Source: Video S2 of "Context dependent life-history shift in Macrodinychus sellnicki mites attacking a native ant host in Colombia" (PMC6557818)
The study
The authors excavated nests of the ant Ectatomma sp. 2 (E. ruidum complex) in Cali, Colombia, dissected the silk cocoons under a stereomicroscope, and recorded the number, stage and position of the mites developing on the ant pupae inside, and the condition of the hosts. Immature mites feed on the pupa; adult mites are free-living.

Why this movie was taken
It illustrates a multiple attack, meaning one worker pupa's cocoon that held more than one mite; a companion movie shows a single attack. This is a single-panel colour view of the remains of the dissected cocoon, with mites on them. No stain or fluorescent marker is used, so colours are natural or due to lighting. Adult mites of this species are about 1 mm long. There is no scale bar or clock in the frames, and the frame interval and magnification are not stated. The paper does not identify the blurred pale material in the lower part of the view.

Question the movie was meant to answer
What state are the mites from a multiply attacked cocoon in once it is opened, and what, if anything, does each of them do?

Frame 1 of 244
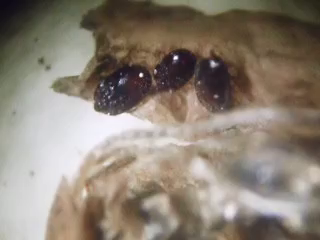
Three Macrodinychus mites, which the authors' legend identifies as having completed their adult moult, lie together on the silk of one opened Ectatomma worker cocoon. An ant larva spins this case and pupates in it, and from the known life cycle the mites' immature stages would have fed there on the pupa, which can do little to groom or flee. An immature of this species needs only one host, and the adult then leaves it and lives freely; in a related species, attacks by two mites made up less than 0.2% of parasitised pupae [PMC4956750]. Three adults from one worker is therefore a fixed food supply split unusually far. To become free-living they must get out of the silk; here dissection has opened it for them.

The three sit side by side on the torn wall, each a domed oval with the dark, glossy cuticle of a hardened (sclerotised) body, finely bumpy on the middle mite and the one nearest the torn tip. Their similar size argues against one having starved the rest, though their tilts differ and sex cannot be read. The rim of the mite farthest from the tip already overlaps its middle neighbour's flank, and a small projection at its end may be a leg. Adults of this species can withdraw their legs into pits on the underside (pedofossae), so resting, disturbed and dead mites could all look like this. The blurred pale material nearby may be host remains, but it is unidentified.

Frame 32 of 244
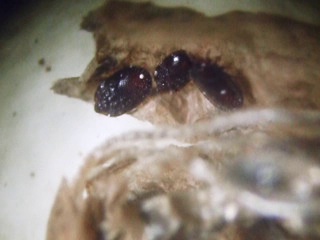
The mite farthest from the torn tip is alive and walking, so at least one occupant of this shared cocoon is a mobile animal. It first tips from a broad-backed stance onto its edge, drawing its rim off the middle neighbour's flank so that a narrow gap opens. It then pivots on the silk, swinging one end back toward that neighbour until it touches and partly overlaps the edge again, while its other end swings away. Thin, jointed-looking legs project from the leading end and from the flank facing the wall, and they change position as the body turns. This is active stepping, since the two other mites and the silk hold their places. Arachnids in general flex their legs with muscles and extend many joints by body-fluid pressure, probably as here.

The small projection at this mite's end at the start was probably already a leg, so it may not have been fully tucked in. The contact could be exploration or simple obstruction; nothing shows feeding or aggression. The other two mites show no movement of their own: the middle one does not shift even while it is touched, which does not yet separate rest from death.

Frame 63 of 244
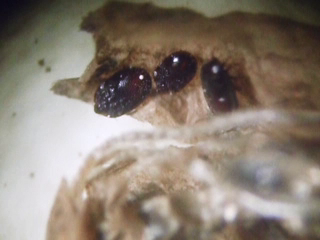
The walking mite now reverses its turn and breaks contact with its middle neighbour. Its leg-bearing end, probably the front, backs off that neighbour's edge and swings toward the cocoon wall, while the opposite end swings back the other way, so the body pivots almost on the spot by roughly a third of a right angle. The turn comes in bouts with a short hold between them, and the legs on the wall side keep changing position. This probably reflects uneven stepping on the two sides of the body, with the claws gripping the silk.

The brief contact left no lasting attachment, which fits a mite meeting an obstacle and reorienting better than feeding or sustained fighting. It may be searching for a path, or responding to light or disturbance. It has gained little ground so far.

The middle mite looks fuller because it is no longer overlapped; neither it nor the third mite clearly moves by itself, so their state remains open.

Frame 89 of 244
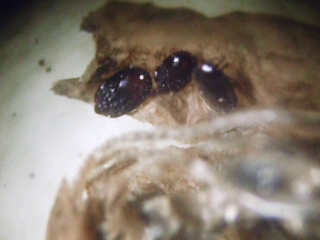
The walking mite turns back and makes contact again with its middle neighbour, so its earlier retreat was not the start of an escape. It first spreads its wall-side legs against the silk. Its leg-bearing end then swings toward the neighbour, its back rolling slightly as it goes, and after a brief hold it edges forward until its shield overlaps the neighbour's rim. The legs flex and reach again as it moves, so they are probably pulling and levering the stiff body around.

Returning to the same spot weakens my reading that it had met an obstacle and turned away. Repeated probing in a tight space, poor footing on the curved silk, or attraction to the other mite would all fit, and nothing shows feeding or fighting.

The touched mite neither shifts nor shows any leg response, and the third also stays put. A mite with its legs tucked in could ignore such a touch, so this does not show that either is dead.

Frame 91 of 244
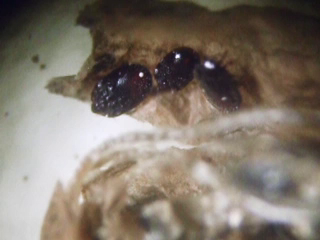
The walking mite pauses against its middle neighbour, keeping its leg-bearing end over that mite's rim with the wall-side legs still spread on the silk. All three mites seem to spread slightly apart, but the torn silk and loose specks shift outward with them, so this is a small change in magnification or focus and not walking.

The hold is too brief to show whether the contact is more than a pause between stepping bouts, and it adds no evidence for feeding or fighting. The middle mite and the one nearest the torn tip show no movement of their own beyond this shared shift, so whether they are resting or dead remains open.

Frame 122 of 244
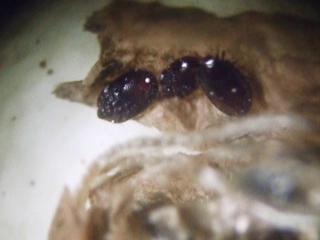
The walking mite ends its pause and pushes further onto its middle neighbour, so the hold was only a rest between stepping bouts. Its body rolls steadily from nearly edge-on until the broad oval of its back shows, and its leading end climbs the cocoon wall across the neighbour's far end, covering more of that flank. The legs toward the wall change position and several now reach beyond the leading end. They are probably gripping the silk and pulling the rigid shield flatter against it; a tilt alone would not carry the front forward.

The middle mite's covered end seems to dip slightly while its free end stays put. It shows no legs and moves only as the walker presses in, so passive pushing is likelier than a response. The mite nearest the torn tip shifts only with the silk, as the whole preparation moves late on. Climbing over favours obstruction in a cramped space, but attraction remains possible, and nothing shows feeding.

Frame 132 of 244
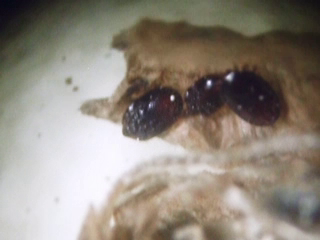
The walking mite keeps its leg-bearing end over its middle neighbour and now swings its rear outward, away from that neighbour. After a near-hold, its broad back turns by about 10 to 15 degrees in one short bout, so the body lies more nearly along the row of mites. Several leg tips still reach past its wall-side edge, and the front edges slightly further up the cocoon wall. The front legs are probably gripping the silk as a pivot while the others step the rear around; pushing off the neighbour could also contribute.

The turn is measured against neighbours that keep their places, so the mite made it itself. It begins with no more than a slight shift of the preparation and continues through a larger jolt, so disturbance by handling may have helped prompt or prolong it.

The middle mite and the one nearest the torn tip keep their places on the silk, even through the jolt, and show no legs. They may be tucked in or dead. Turning without biting or dragging favours repositioning over feeding or fighting.

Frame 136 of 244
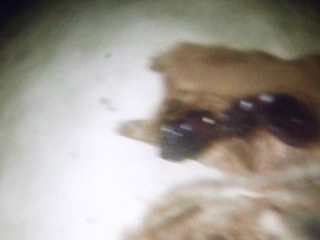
None of the three mites visibly changes its posture or its place on the silk. The walking mite still lies over its middle neighbour's rim, and the spacing and tilt of all three stay essentially the same while the silk and the loose specks slide along with them. The movement is therefore the observer shifting the dish or camera, and the blur it causes at the end hides any small leg movements.

The walker's hold is probably another rest between stepping bouts, though it is too short to show whether the handling made it stop. The other two show no visible reaction to being moved, which fits tucked-in or dead mites equally well.

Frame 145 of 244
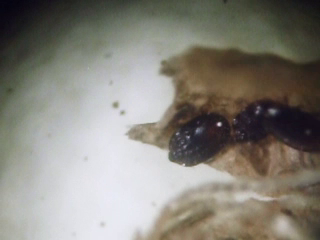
The walking mite has left its rest and shifted its stance, lowering its wall-side edge and swinging its body to lie more nearly along the row. The change is modest, but the walker moves relative to both neighbours, which keep their spacing and tilt as the preparation slides. Its leading end still overlaps the middle mite, whose wall-side edge looks more exposed, so it has eased back from its climb without breaking contact. It probably re-stepped with its legs, though these are not clear and its rear now runs out of view. Handling may have prompted it.

The mite nearest the torn tip and the middle mite remain still, with no legs visible. Sharper focus shows dense fine glints on the middle mite and on the free end of the one nearest the tip, with finer ones on its reddish end. Textured cuticle or surface residue could explain this, as could different body faces turned toward us. The walker looks smoother, but its rear is hidden, so this does not establish a difference in stage.

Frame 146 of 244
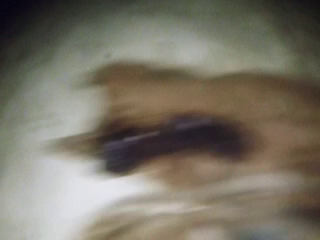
None of the three mites can be shown to act here, because the dish is being slid quickly under the microscope and the smear hides legs and body edges. The mites, the torn silk, the loose specks and the unidentified pale material all shift the same way together, far faster than the walker has moved by its own stepping. The row seems to fuse into one dark band only because of this blur, so it is not evidence that the mites have pressed closer together.

All three apparently stay in their row on the cocoon wall through the push. The walker probably holds on with its claws, while the other two could be held by the silk, by residue or simply by resting in its curve, so staying put does not show that they are alive. The slide brings the walker's rear back into view, so its stance can be checked once the picture sharpens.

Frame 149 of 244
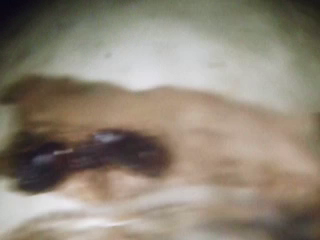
The walking mite keeps its place through this handling, still lying with its leading end over the middle mite's far end. In the brief sharp view between two fast slides of the dish, its rear shows again as a complete, smooth oval with a paler edge, and it neither turns nor advances relative to its neighbours. It is probably resting or bracing with its claws, though the legs are too indistinct to tell.

The middle mite and the one nearest the torn tip also keep their posture and show no legs, so whether they are resting or dead is still unresolved. As focus sharpens, glints stand out across the reddish end of the mite nearest the tip too. That reddish tone probably comes from hardened, tanned cuticle. A dark body on the silk beside this mite could be residue, perhaps the ant larva's waste (meconium), or another mite; it cannot be identified here.

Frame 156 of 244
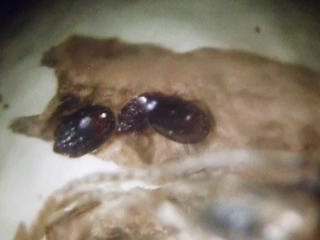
The walking mite stays put on its middle neighbour through further slides of the dish, and it keeps its legs out. Each time the picture sharpens, short leg tips project from its wall-side edge onto the silk, which were too indistinct to see before. It is therefore probably standing and gripping, not tucked in. Macrodinychus adults can retract their legs into pits in the cuticle [PMC5639873], so a mite that keeps them out may be ready to step again. Its back remains an oval with a paler rim and fine glints at the rear, with no clear turn or advance.

The middle mite keeps its place and shows a coarser, lumpy surface full of glints. This could be an underside with folded legs, a sculptured or collapsed cuticle, or residue; the view cannot decide. The mite nearest the torn tip also stays still, with similar relief at its free end. The dark body beside it keeps its place on the silk and shows no legs, so residue remains possible.

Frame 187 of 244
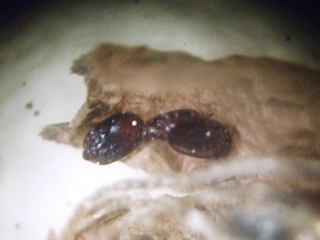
The walking mite steps again and backs out of its climb, now wedging against its middle neighbour's flank. It first turns steeper, its front legs reaching up the cocoon wall. As it does, the middle mite's domed outline flattens: the bright reflection on its back disappears, partly under the walker, and a pale wall-side margin comes into view, which makes a wholly collapsed body less likely. The walker's leading end then drops away from the wall and its body swings back to lie nearly along the row while the preparation is almost still, so this is the mite's own work. Its wall-side legs become hard to see, probably because they now press against the neighbour or the silk.

Late on, the middle mite moves before the walker's body does. Its free end lifts and tilts over a few frames, showing pale projections that could be legs, while the walker's visible back holds still. Then both bodies drop together in one step, and that free end closes the gap to the mite nearest the torn tip. The shared step shows that the two are mechanically linked, so hidden walker legs could still be levering its neighbour, but self-movement by the middle mite is now a real possibility.

The mite nearest the tip stays put.

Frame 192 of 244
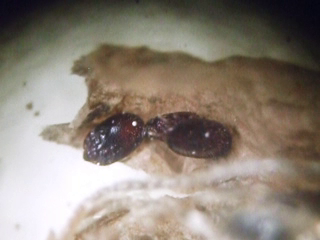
The middle mite now rolls or settles toward its neighbours' level. Its wall-side margin sinks away from the cocoon wall and flattens, while the silk and the mite nearest the torn tip barely shift. The change builds gradually and then holds, and the bright glints on the middle mite's flank fade as that surface tilts.

The walking mite keeps almost the same outline and position, with at most a slight roll. That makes a simple shove by the walker less convincing than before, and self-movement by the middle mite more plausible. The walker's hidden legs could still be levering it, or it could be settling after the earlier push, so this does not prove it is alive. The narrow, pale-tipped projections at its free end, where it meets the mite nearest the tip, also look slightly rearranged. They may be legs, but no clear stepping is visible.

The mite nearest the tip remains still, so the walker is still the only occupant clearly shown to be active.

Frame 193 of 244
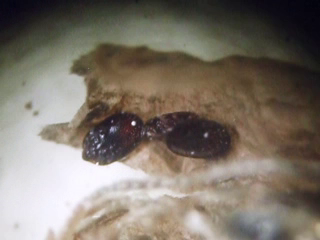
None of the three mites visibly acts over this single-frame step. The middle mite holds the lowered posture it had just settled into, the walking mite stays pressed along its flank, and the mite nearest the torn tip keeps its tilt; all three slide very slightly together with the silk and loose specks. The middle mite neither springs back nor sinks further, so its roll has at least paused, but one frame is too short to tell a resting animal from one that was passively tipped and left there. The narrow projections at its free end also hold their arrangement, with no stepping.

The picture has dimmed, and the walker's fine glints have faded although its body has not turned. Fading glints are therefore weak evidence of tilting, and my reading of the middle mite's roll should rest on its changed outline instead.

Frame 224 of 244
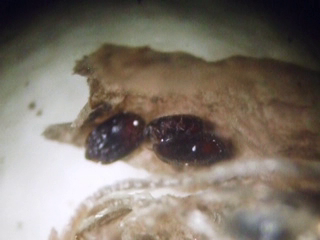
The walking mite climbs its middle neighbour once more, gives that up, and then begins to pass alongside it, its clearest progress since it first turned. After a short hold its front rises over the neighbour's flank, its back turns broad side up, and a wall-side leg reaches onto the silk. It soon backs down again. It then swings its rear away from the cocoon wall, tips its back and slides its leading end along the neighbour's flank toward the mite nearest the torn tip. Fine leg-like projections appear at that end late on, so it is probably pulling itself forward with its front legs.

The middle mite rocks as the walker climbs and rocks back as it retreats: a pale ridge and a facet catch the light, then turn away. Because this follows the walker's climb and reverses with it, levering by the walker is likelier than self-movement here, though neither is proved. Once uncovered, it shows narrow, reddish, zigzag relief that resembles legs folded against an underside, making residue or collapse less likely. It takes no steps, and the mite nearest the tip stays still. Giving up the climb and moving past also favours the neighbour being an obstacle over being food or a rival.

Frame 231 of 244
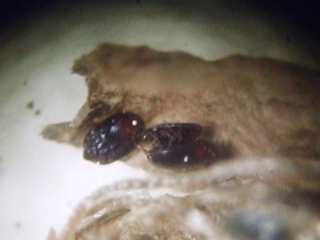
The walking mite and its middle neighbour now sink away from the cocoon wall together, while the walker gains a little more ground toward the mite nearest the torn tip. The walker creeps forward by less than a tenth of its length, and both bodies shift away from the wall by roughly a tenth, mostly in one run of small steps that speeds up and then stops. The middle mite rolls as it goes and ends with a straight, glinting rim toward the wall, probably the edge of its shield, so its leg-bearing face is turned toward us. The silk and the mite nearest the tip barely move.

Because the two bodies move at the same time and by similar amounts, they are probably hooked or pressed together, and the timing does not show which one drives the motion. As they part at their front ends, a pale, curled part at the middle mite's front opens out and pale, jointed-looking parts appear in the gap. They are probably legs, but it is unclear whose. The walker may be pulling itself along its neighbour and rolling it passively, or the middle mite could be unfolding its legs. The zigzag relief changes with the roll, so viewing angle alone could explain that. The third mite still does nothing visible.

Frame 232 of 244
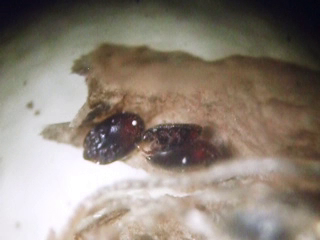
The pale, jointed parts between the walking mite and its middle neighbour shift again. A thin tip now reaches slightly lower, toward the mite nearest the torn tip, while that mite and the silk stay put. This favours a leg feeling for a hold or repositioning, although one frame is too short to show a full step. The parts appear to sit at the front of both bodies, so their owner is still uncertain.

The walker's back seems to tip a little further from its neighbour, its bright reflection sliding down the shield as more of the middle mite's folded, leg-like relief is exposed. The view also brightens, which makes some of that relief easier to see. The middle mite's straight wall-side rim holds its place, so its roll has paused and gives no fresh evidence of self-movement. The mite nearest the tip still does nothing visible.

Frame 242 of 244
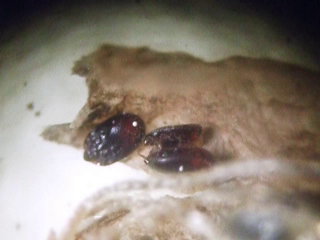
The walking mite works itself off its middle neighbour's flank in two phases. It first slides a little further toward the mite nearest the torn tip, by less than a tenth of its length, easing away from the cocoon wall so that a gap opens between the two bodies. During this slide one thin front leg arcs forward and its tip rests against or very near the third mite. The walker then draws back slightly and that leg swings free and straightens, still pointing at the third mite. It stays with the walker's front as the bodies separate, so this leg, at least, is probably the walker's. It was probably feeling for a hold or braced, and now needs new footing.

The middle mite's shield tilts only slightly while its leg-like relief becomes less exposed. A second, stouter pale limb shifts across the gap beside its underside while the shield itself is nearly still. It could be another walker leg letting go, or a front leg of the middle mite; the view does not settle this, so self-movement by that mite is neither shown nor excluded. It takes no step. Only the walker is clearly active, the third mite does not respond to the leg, and resting or dead remain possible for the other two.

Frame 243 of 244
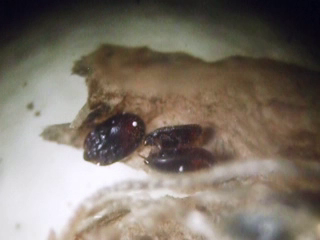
None of the three mites clearly acts over this single-frame step. The walking mite holds the stance it reached by easing off its middle neighbour, and its thin front leg still points toward the mite nearest the torn tip, with no new step. The leg has neither hooked back nor visibly taken weight, so it may be between reaching and gripping. The walker's back reflection and the middle mite's folded, leg-like relief look slightly different, but the whole view has dimmed, so this is not good evidence that either body rolled.

The mite nearest the tip keeps its tilt and shows no legs. One occupant of this shared cocoon is clearly alive and mobile, though it has not left the silk. The middle mite has moved mostly together with the walker, with one short tilt while the walker's back was still, and the third has shown no movement of its own. Stillness alone cannot tell whether those two are resting or dead.

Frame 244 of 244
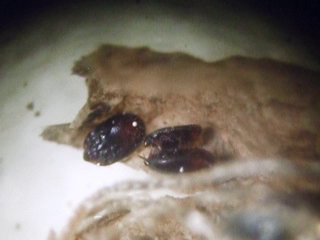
The walking mite holds its stance beside its middle neighbour, its body still eased off that mite's flank and its front still directed toward the mite nearest the torn tip. Its reaching front leg now looks slightly forked at the end, as if a second fine tip had come into view. That could be a small leg adjustment, but it is no larger than the flicker between neighbouring frames, so I would not count it as a step. The middle mite keeps its tilt and its folded, leg-like relief, and the third mite keeps its posture.

The movie therefore ends with the walker probably paused between stepping bouts, its legs still out and not tucked in, and still on the silk. The authors' legend describes one mite as trying to escape, and the walker is the only candidate; its repeated stepping fits that, but the movie cannot show the goal. This last step adds nothing about whether its two neighbours are alive.

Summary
Macrodinychus immatures are known from other work to feed on an ant pupa inside its silk cocoon, then become free-living adults [PMC4956750]. This movie shows only what follows: three dark, hardened mites on one opened cocoon (frame 1), which the authors' legend says have completed their adult moult. There is no clock, so times are frame numbers.

The mite farthest from the torn tip is walking from the start. It tips off its middle neighbour and swings back onto it (1–32), withdraws (63), returns (89), and climbs onto that mite's far end with its legs reaching over the silk (122). It turns a little further as handling begins (127–132) and mostly keeps its place during the dish slides, legs out (to about 163). It then backs down along the neighbour's flank (172–187), climbs once more (199–208), gives that up and works past the flank (215–238). By 242–244 it has eased off and drawn back slightly, with a thin front leg pointing toward the third mite.

The middle mite, motionless through frame 86 although touched, later rolls until its leg-like relief faces us, mostly in step with the walker. The mite nearest the torn tip never clearly moves. No mite leaves the silk.

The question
The movie answers this partly. By the authors' identification all three are adults; sex cannot be read. One is clearly alive: it pivots, steps, climbs on its neighbour and works along its flank (frames 32, 63, 89, 122, 187, 205, 224 and 238), moving while the silk and the third mite stay put. The authors describe one mite as trying to escape, which fits this walker, although the goal itself is not visible. The middle mite's state is open: it usually moves with the walker (187, 202–211, 224–231), which favours being levered, but its free end tilted while the walker's visible back was still (183–186), and a pale limb of uncertain owner shifted beside its underside (238–242). The mite nearest the tip does nothing visible. Resting and dead remain possible for both. No feeding, fighting or departure is seen, and dissection may have prompted the walking.

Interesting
First, three adults came from one worker pupa. In a related species attacks on one pupa by more than one mite were below 0.2% and involved only two mites [PMC4956750], so this host may offer more food or be attacked more often. Confidence in the contrast is moderate, because the species and hosts differ. Comparing adult mite size with the number of mites per host, for worker and for larger sexual pupae, would test it.

Second, the walker returns to and remounts the middle mite (89, 122, 205). Obstruction is my preferred reading, with low to moderate confidence; attraction, even mate-seeking, is possible. Sexing slide-mounted mites and offering walkers a live mite, a dead mite or a bead of equal size would separate these.

Third, the middle mite probably shows its underside with folded legs (224), so adult cocoon-mates of similar size may differ in activity. Macrodinychus adults can retract their legs into pits in the cuticle, which protects them [PMC5639873], so this could be protective stillness, a recent moult or death; I am unsure which. Undisturbed filming, gentle warming or touch, and then microscopy for shed skins would decide.

